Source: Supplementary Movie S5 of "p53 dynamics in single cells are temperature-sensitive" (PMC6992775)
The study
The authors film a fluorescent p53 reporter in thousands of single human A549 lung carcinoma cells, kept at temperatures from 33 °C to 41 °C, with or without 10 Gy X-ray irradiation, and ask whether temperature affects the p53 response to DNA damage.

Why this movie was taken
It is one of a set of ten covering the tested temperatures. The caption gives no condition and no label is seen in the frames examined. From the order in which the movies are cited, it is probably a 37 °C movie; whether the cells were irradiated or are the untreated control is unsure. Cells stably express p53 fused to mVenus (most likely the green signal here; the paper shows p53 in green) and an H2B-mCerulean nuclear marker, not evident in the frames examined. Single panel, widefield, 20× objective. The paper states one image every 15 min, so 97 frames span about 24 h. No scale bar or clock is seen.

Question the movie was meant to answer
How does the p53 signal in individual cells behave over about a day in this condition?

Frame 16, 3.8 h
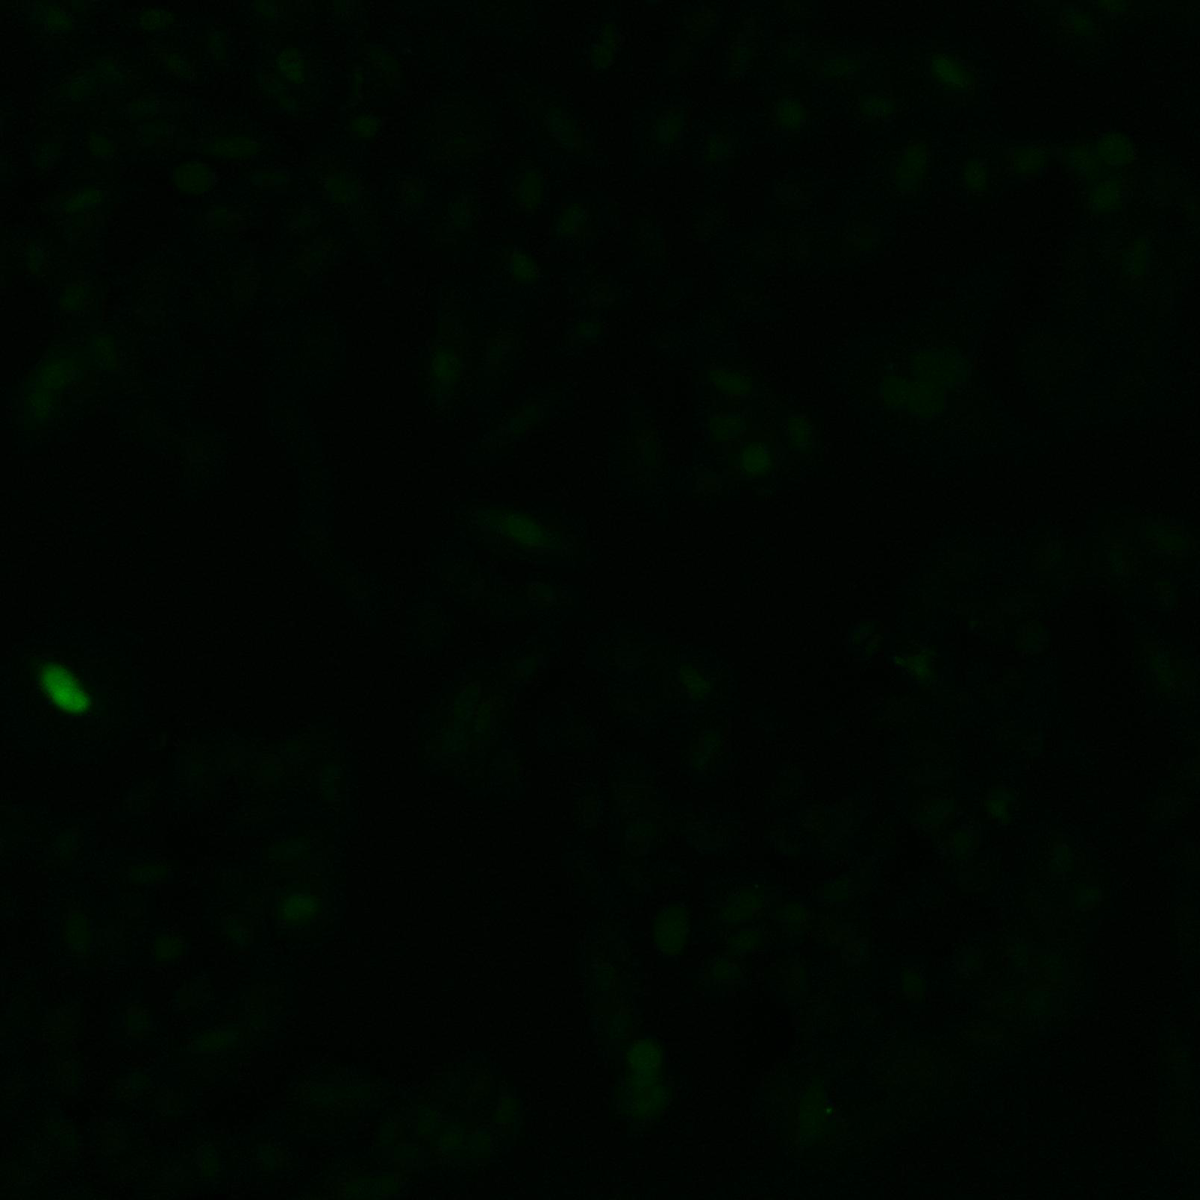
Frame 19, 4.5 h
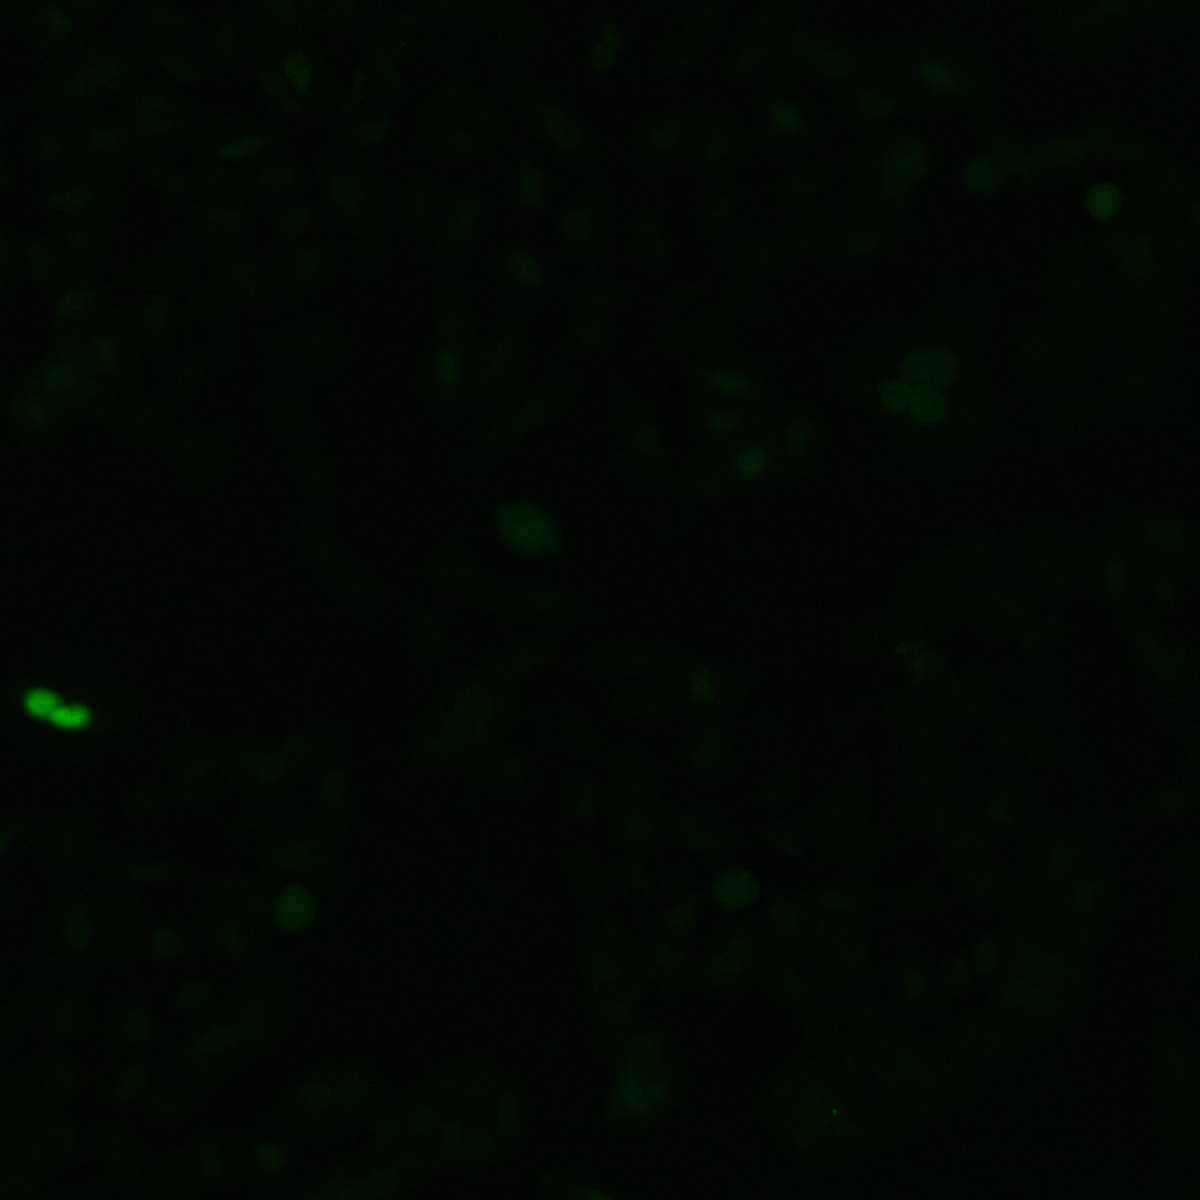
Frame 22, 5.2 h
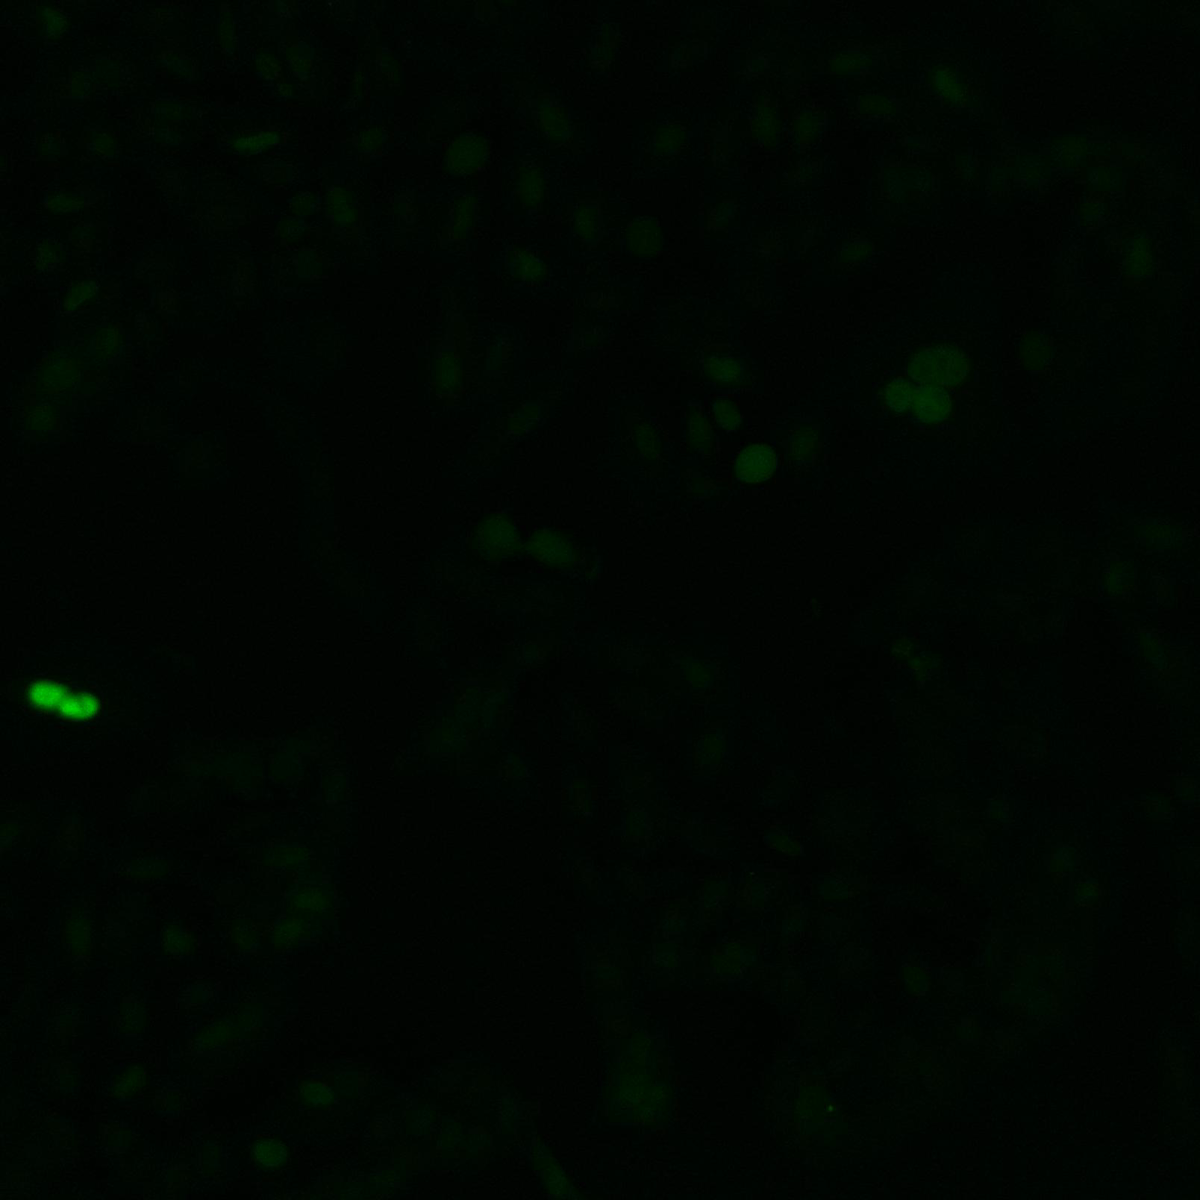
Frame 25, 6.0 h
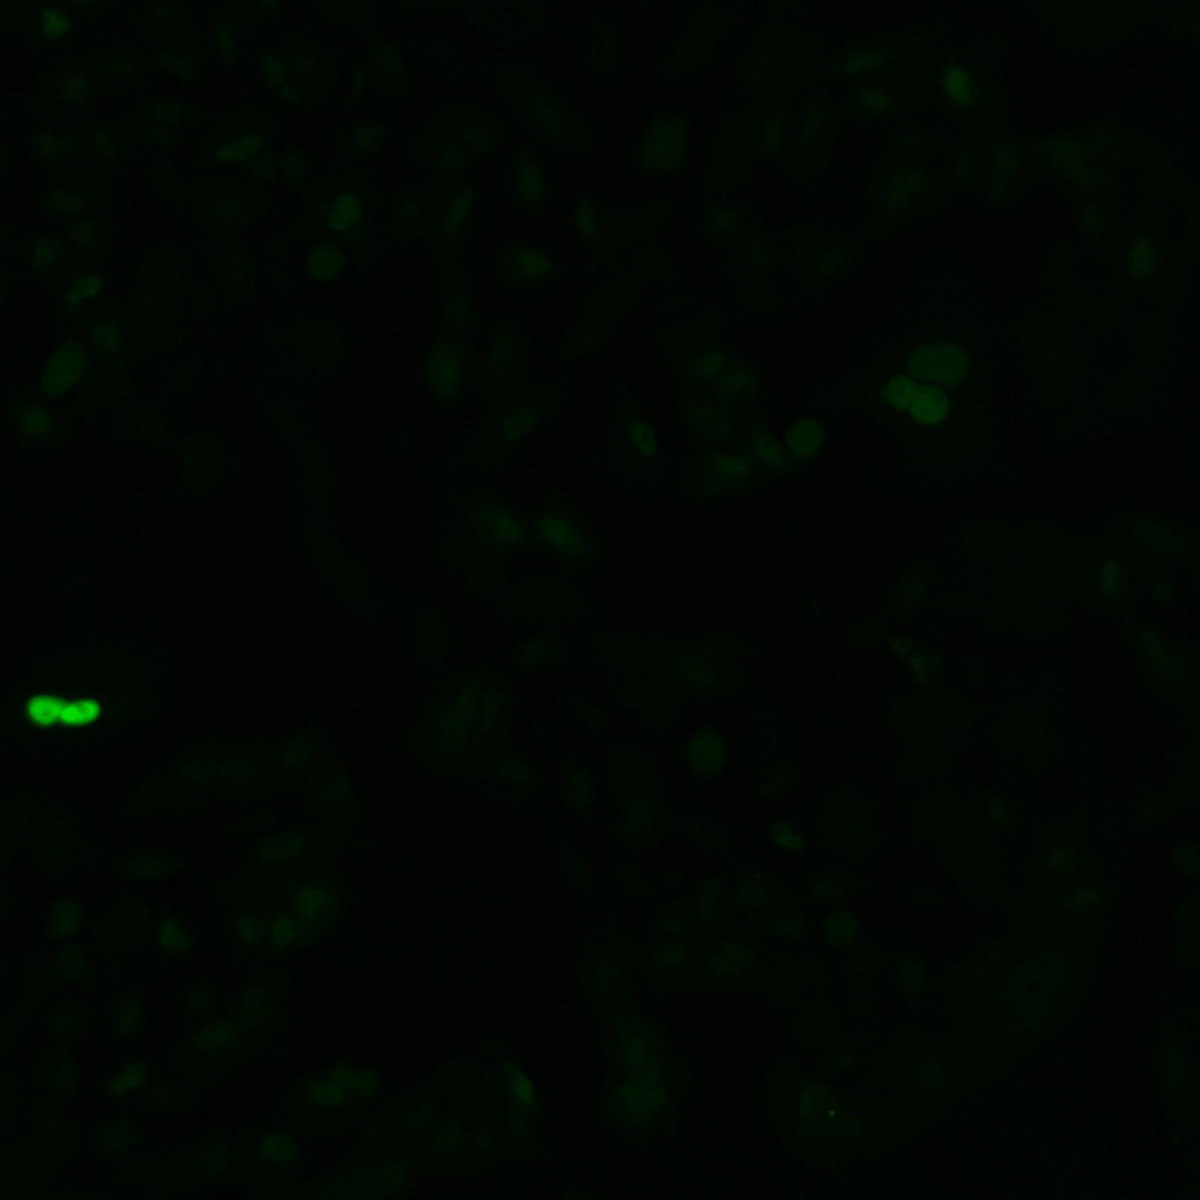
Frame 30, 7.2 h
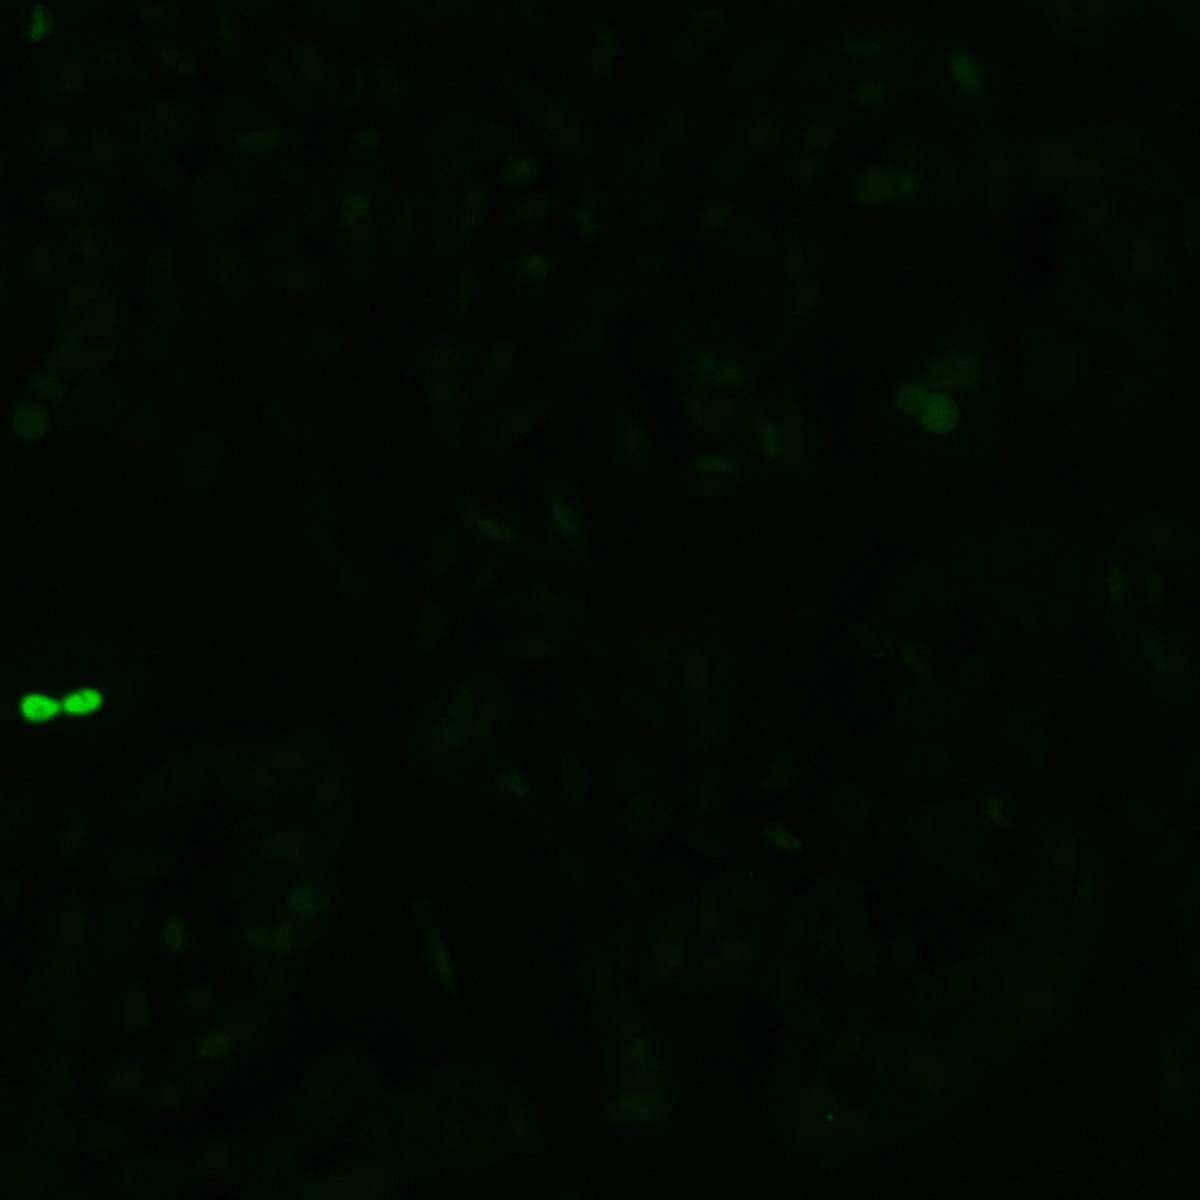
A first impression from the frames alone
One undivided pair of nuclei runs a single p53 episode of about 20 h instead of pulses. Frames show the pair brightening steeply from about 3 h, staying very bright from about 7 to 16 h, then fading to well below plateau by 24 h without mitosis; nucleolus-like dark areas persist once resolved. Established knowledge: MDM2/Wip1 feedback usually gives pulses of 5-6 h, and failed cytokinesis can stabilise p53 through PIDDosome/caspase-2 cleavage of MDM2. Inference: MDM2 restraint is weakened here for many hours and later recovers. The eventual decline is the less expected part, because extra centrosomes should keep signalling. It suggests a transient trigger, loss of the activator, or restored MDM2. High reporter expression could explain the level but not easily the rise and fall. Detector saturation may hide pulses on the plateau.

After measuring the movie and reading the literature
Paired nuclei keep p53 high for hours
In a culture that was probably not irradiated, one pair of touching nuclei, perhaps in a single cell, kept the tumour suppressor p53 very high for about 12 to 14 hours and then lost most of it, without large pulses in the nucleus that could be measured; the cause cannot be told from the movie.

Untested first: what causes this episode, and whether the pair is one cell, cannot be settled with one green channel and one example.

In A549 cells p53 normally rises in pulses of a few hours as MDM2 and Wip1 pull it down. In Movie S5 one touching pair of nuclei behaves differently. It brightens steeply from about 3 h, stays high, and mostly falls between 16.5 and 19 h. The width is about 14 h at half-maximum and 12-13 h at half of the rise; a mask-dependent integrated measure gives 17 h. The reported 20 h is foot to foot. A small bump at 2 h and a shoulder near 20 h flank it. No division was seen.

Saturation affects the right nucleus heavily. The left one is clipped early but much less from 9 h, and its lower percentiles vary by about 3% around a smooth trend; the same measure in irradiated S6 gives a median of 32%, 0 of 165 nuclei being as flat, although those nuclei are dim. Large pulses are unlikely on the left; the right is undecided.

One visible outline of cytoplasm surrounds both nuclei and their signals correlate (0.95). Against one shared pool, they differ in brightness at the start and at 15 h (150 against 199). I place a binucleate cell at about 0.6-0.7.

The pattern was found in 1 pair of S5 and in 0 of 3 other pairs followed. In S7 and S3 one nucleus lost p53 alone; in S6 the pair stayed bright and unequal. Only 2 of 6 long S5 tracks are paired or multi-lobed, and most long tracks shown in S6 and S7 are single nuclei. So a special link to paired nuclei is not shown. The pair is also far brighter than the field at time zero, which fits unusual expression of the EF1A-driven reporter.

S5 is probably the unirradiated control: divisions are visible, though not counted, and the first synchronous pulse of S6 is absent.

The text, legends and Figures 1-2 do not report such a cell; Figures 3-5 and supplementary figure images were not opened. The nearest opened paper shows cytokinesis failure in A549 stabilising p53 through caspase-2 cleavage of MDM2; a related reporter study saw no sustained accumulation. What remains new is one live trace. Filming induced binucleate cells with and without PIDD1 or caspase-2, beside a constitutive mVenus, would test the cause.

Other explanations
As cause of the episode: (1) outlier reporter expression or impaired feedback, 0.35. For: p53 cDNA under EF1A, pair already far above the field at time zero, track peak 112 against 19-28 for the other five long S5 tracks. Against: rise and fall within hours need more than a constant high level. (2) Endogenous damage or mitotic error, with binucleation a companion, 0.25. For: single nuclei also stay above threshold for long. Against: damage normally gives pulses in this line. (3) Other or unknown, 0.1. (4) Separate question: two adherent sister cells rather than one cell, 0.3; supported by unequal nuclei and by S3 and S7, opposed by the single outline. (5) Large hidden pulses: below 0.1 in A, about 0.2 in B. (6) Bleaching, focus or display scaling for the whole rise and fall: below 0.05, because the field median stays at 5-6 while the pair changes.

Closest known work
Nearest, opened: PMC5287111: cytokinesis failure in A549 gives caspase-2 cleavage of MDM2, p53 and p21 rise and arrest. Same: cell line and, if the pair is binucleate, state. Differs: induced by inhibitors, immunoblots and flow cytometry in the passages read, no single-cell time course there. PMC5394551 (opened in passages): A549 p53 reporter; isolated pulses in basal state and, in damage experiments, sustained nuclear accumulation "not observed". This cell is an exception. PMC13147676 (opened in passages): spontaneous binucleate mouse fibroblasts have activated p53, by staining. Not opened, abstract only: PMC8881269, PMC3218058. Left as new after five searches: one live p53 trace of an apparent spontaneous pair with rise, plateau and fall.

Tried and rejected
Halo around the pair as an unclipped proxy: noisy and contaminated by neighbours, does not follow the nuclei. Cytoplasm box: flat on the plateau but lags the nuclear fall and is contaminated early. Global segmentation of six movies: no output. Track survey: low threshold and breaks at fusions; most long tracks in S6 and S7 are single nuclei, which counts against a special link to paired nuclei. The (514,529) S5 track is a dividing cell. Needed but impossible here: base rate of paired cells with low p53 (no nuclear marker), raw unsaturated data, constitutive mVenus control, division count in S5.

